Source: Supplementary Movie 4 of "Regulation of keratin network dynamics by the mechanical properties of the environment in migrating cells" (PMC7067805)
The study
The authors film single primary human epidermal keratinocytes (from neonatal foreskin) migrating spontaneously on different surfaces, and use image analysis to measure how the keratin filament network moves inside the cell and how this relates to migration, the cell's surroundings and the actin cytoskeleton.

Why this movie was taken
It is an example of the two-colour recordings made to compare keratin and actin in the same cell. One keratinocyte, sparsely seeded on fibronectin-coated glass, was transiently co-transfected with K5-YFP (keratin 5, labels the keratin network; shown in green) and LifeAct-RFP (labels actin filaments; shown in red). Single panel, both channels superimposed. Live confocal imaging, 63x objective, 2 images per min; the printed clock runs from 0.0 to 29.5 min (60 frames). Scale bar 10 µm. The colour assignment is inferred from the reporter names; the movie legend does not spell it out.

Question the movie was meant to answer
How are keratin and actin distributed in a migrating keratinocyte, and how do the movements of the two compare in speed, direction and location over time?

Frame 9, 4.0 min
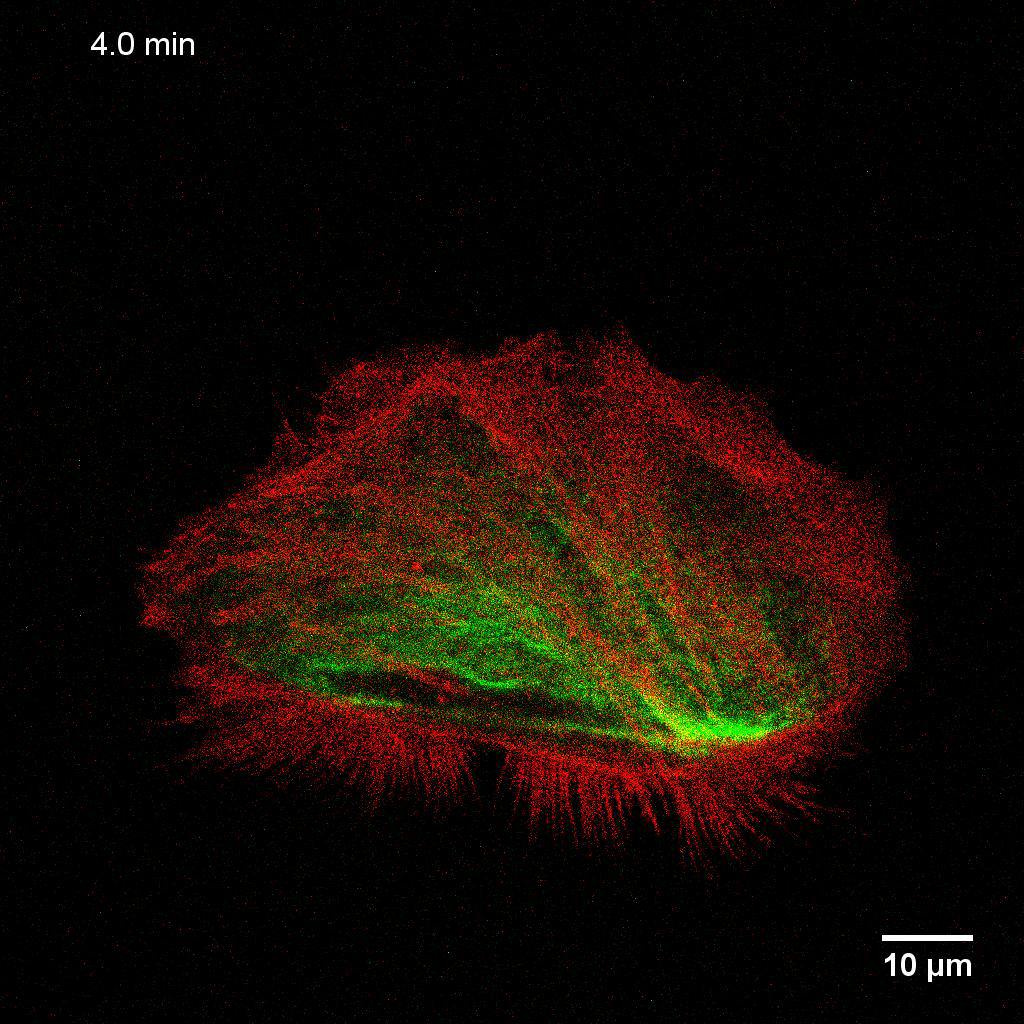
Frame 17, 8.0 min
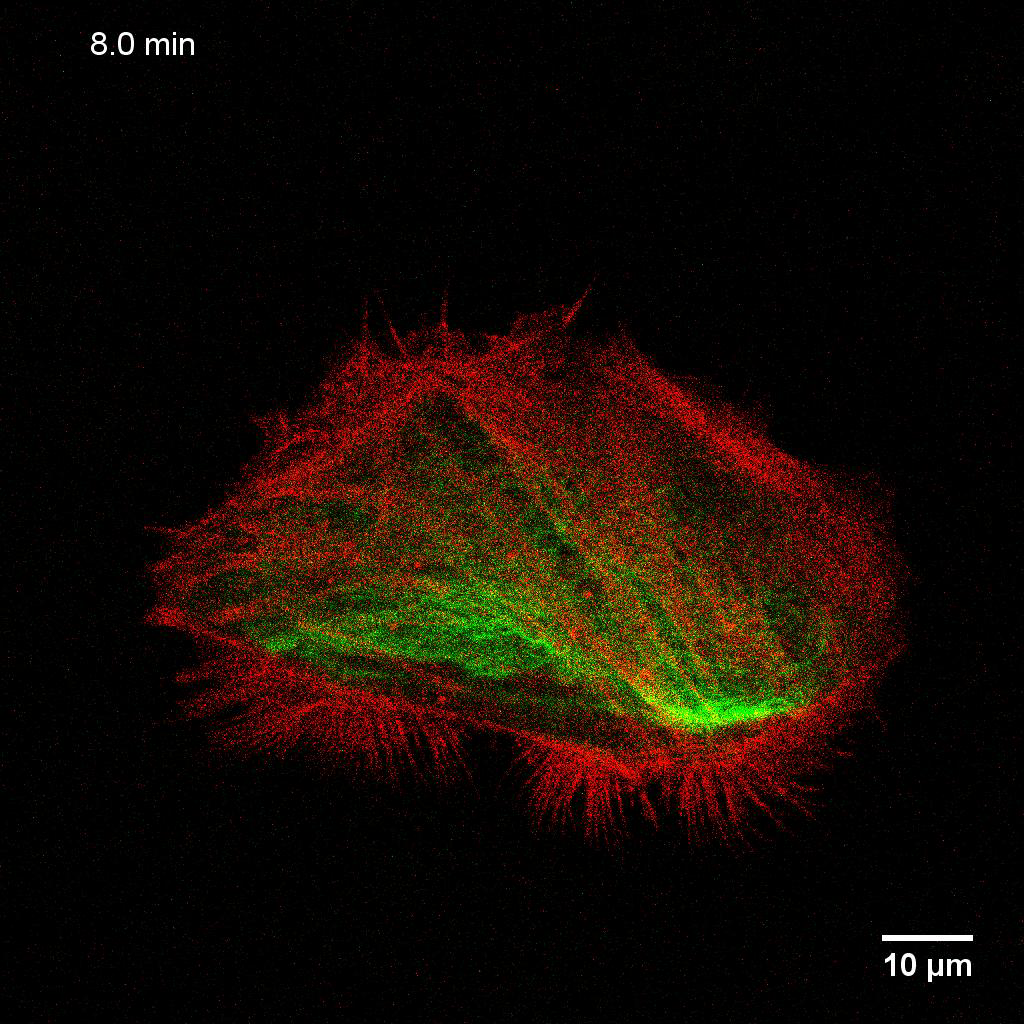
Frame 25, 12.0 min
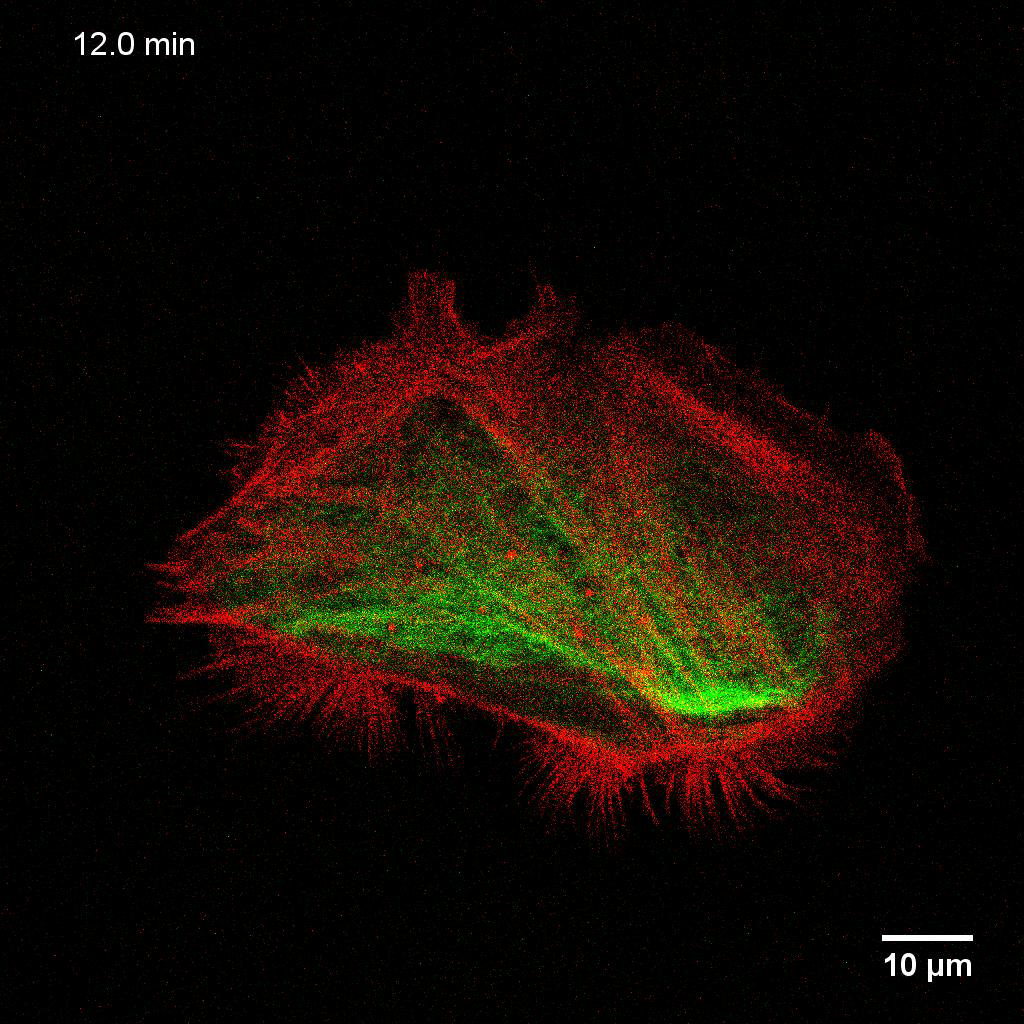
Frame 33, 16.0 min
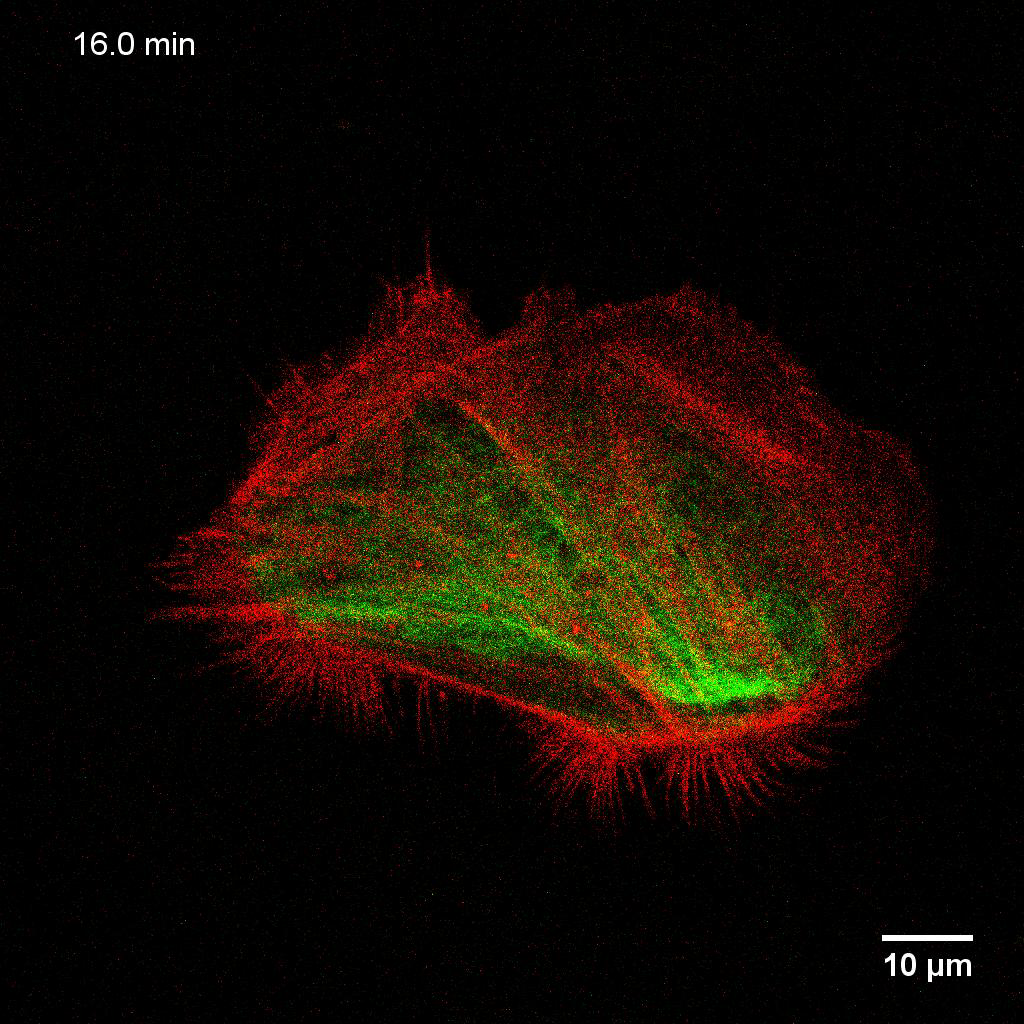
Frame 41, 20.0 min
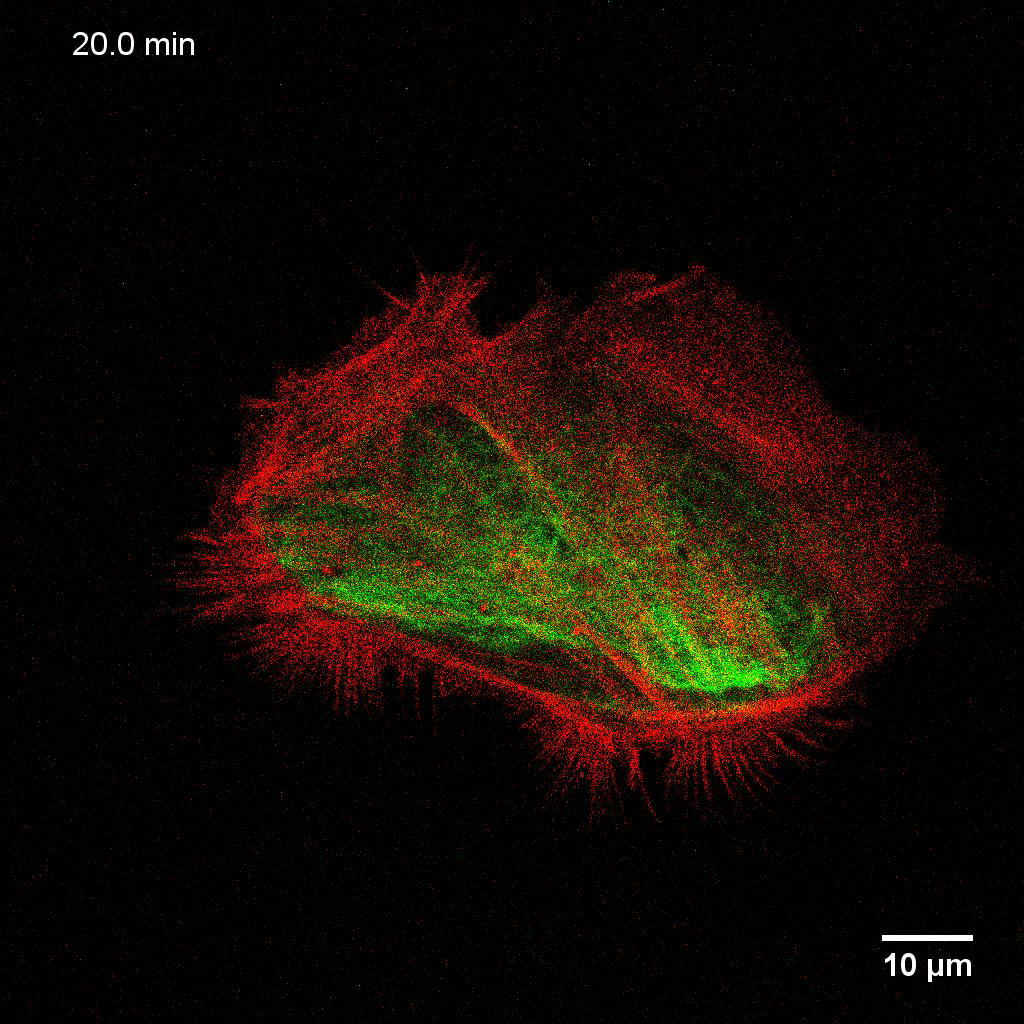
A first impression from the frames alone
A second rear actin arc replaces the first and acquires its own keratin strand. Seen: the arc that travels in with the dense keratin fades while another strengthens about 3 µm behind it at the base of the retraction fibres. A faint keratin strand then appears just inside the new arc, moves with it, and nearly merges with the main mass. Inference: the rear may advance in steps, building a new contractile cable at the anchored fringe instead of dragging one cable throughout. Fresh actin may gather or nucleate keratin. The sequence is clear but was seen once.

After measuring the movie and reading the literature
Rear actin cable replaced; trailing keratin gathers
At the back of the one crawling skin cell filmed in two colours, an inward-moving actin cable fades while another strengthens behind it, and a faint layer of keratin already trailing there brightens into a strand just inside the newer cable.

What could not be tested comes first: there is one two-colour cell, one optical plane, no myosin label and no way to mark old keratin. Cause and generality are therefore open.

A migrating keratinocyte must keep drawing its back edge off anchored retraction fibres. In this cell the actin cable at the back is replaced by another. The first arc lies on the rear face of the dense keratin corner, moves inward at 0.53 µm/min and dims (peak 149 to 59, frames 3-33). A second becomes separable behind it at about frame 15, 2.5-2.7 µm away, and strengthens. It begins almost still (0.16 µm/min) and later moves at 0.44. It is not wholly new: further left the rear cable is strong early, and at x=640 three ridges exist by frame 6. Ridges separate again at about frames 42-51 in 3 of 4 columns, but as little as 1.1 µm apart, so this may be a split. The count is one clear replacement and one possible second.

The keratin strand is real. Red-to-green leakage predicts about 20 grey levels; the strand reaches about 100. It starts 0.8 µm inside the arc and moves at 0.38 µm/min, slightly faster than the arc (0.33) and the main mass (0.30). It is patchy along the rear. With leakage subtracted, a faint keratin shelf is already there at frames 12-15, continuous with a spur seen from frame 1. This partly meets the reader's own refutation test. Shelf keratin rises 120% from its frame-13 minimum but only 66% from frame 1, then falls, while cell-centre keratin signal rises 48%. Net recruitment is therefore not secure. Gathering of existing keratin is enough; nucleation by fresh actin is neither needed nor excluded. In related work keratin nucleates preferentially at the front, and can do so without actin.

A dim keratin shelf also separates from the bright mass in Movie 1, 1 of 3 other movies, none with actin.

The source paper plots averaged rear flow, with actin and keratin matched at the back (Fig. 8; text). I found no arcs or strand described in what I read; supplementary Fig. S9 was not opened. The nearest paper shows trailing-edge actin assembly and inward acto-myosin flow in the same cell type. What is left as new is a two-colour example with keratin, in one cell. Fading may be loss from the plane, since keratocyte cables roll upward.

I put cable takeover at about 70%, a repeating handover at 40%, and condensation of trailing keratin at 65%. Z-stacks with myosin, and photoconverted keratin, would decide.

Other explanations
1) Actin-triggered new keratin nucleation. For: the strand signal rises near the arc. Against: keratin already fills the shelf before the arc resolves; published nucleation in migrating keratinocytes is preferentially at the leading edge on new hemidesmosomes, which disassemble at the trailing edge. Not excluded, no photoconversion. About 10%.

2) Arcs rise out of the focal plane and do not disassemble, as in rolling fish keratocyte fibres. For: single plane; arcs fade after moving in under keratin. Against: does not explain the strengthening rear arc. Untested; about 35% as the cause of fading.

3) Both arcs present from the start, at different heights or positions. For: three ridges at x=640 by f6, and the left cable is early. Against: at x=730-770 one rear ridge at f3-9, two only from f15-21. About 20%.

4) Bleed-through or display artefact. Against: strand is several-fold above predicted crosstalk and offset from the arc. Under 3%.

5) Focus or brightness drift in green. For: centre green rises 48% from f1 to f43, close to the shelf's 66% from f1. Against: +120% versus +23% from f13, and a peak resolves in shape, not just brightness. Likely contributes; about 20% as the main cause of the brightening.

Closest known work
Nearest: PMC10881163 (opened): normal human epidermal keratinocytes; new actin is polymerised at the trailing edge and myosin II incorporates more proximally, with TIRF kymographs of rear acto-myosin flow. Same: cell type and rear-born, inward-moving actin. Differs: no keratin and no discrete cable handover in the passages read. Left as new: only a two-colour example of arc takeover with trailing keratin brightening inside it, in 1 cell.

PMC6050267 (opened): fish keratocyte stress fibres roll as a wheel; in slow cells ventral fibres hardly move while the rear advances. Differs: 3D rotation, species, no keratin.

PMC7924876 (opened): keratin nucleates at hemidesmosomes, in migrating HaCaT preferentially at the leading edge, and also without actin filaments. Differs: front, not rear.

PMC3718327 (opened): review of stress fibre subtypes, including trailing-edge ventral fibres.

PMC7877910 (abstract only): stress fibres form from cortex without precursor bundles. PMC4714978 (abstract only): arcs fuse into ventral stress fibres during flow.

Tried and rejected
Bleed-through as the strand's source: fitted in the fringe and rejected. New keratin as a necessity: log-scaled, crosstalk-corrected views show keratin already there. A handover interval: dropped, as there are at most two events. A backward ridge tracker jumped between ridges at several x (including 700, 720 and 820), so its birth times were not used. The automatic outermost-peak search in corrected green often caught noise peaks (q about 2) behind the cell, so it was not used for timing; its output was also cut off after x=730. The stripe movies were uninformative.

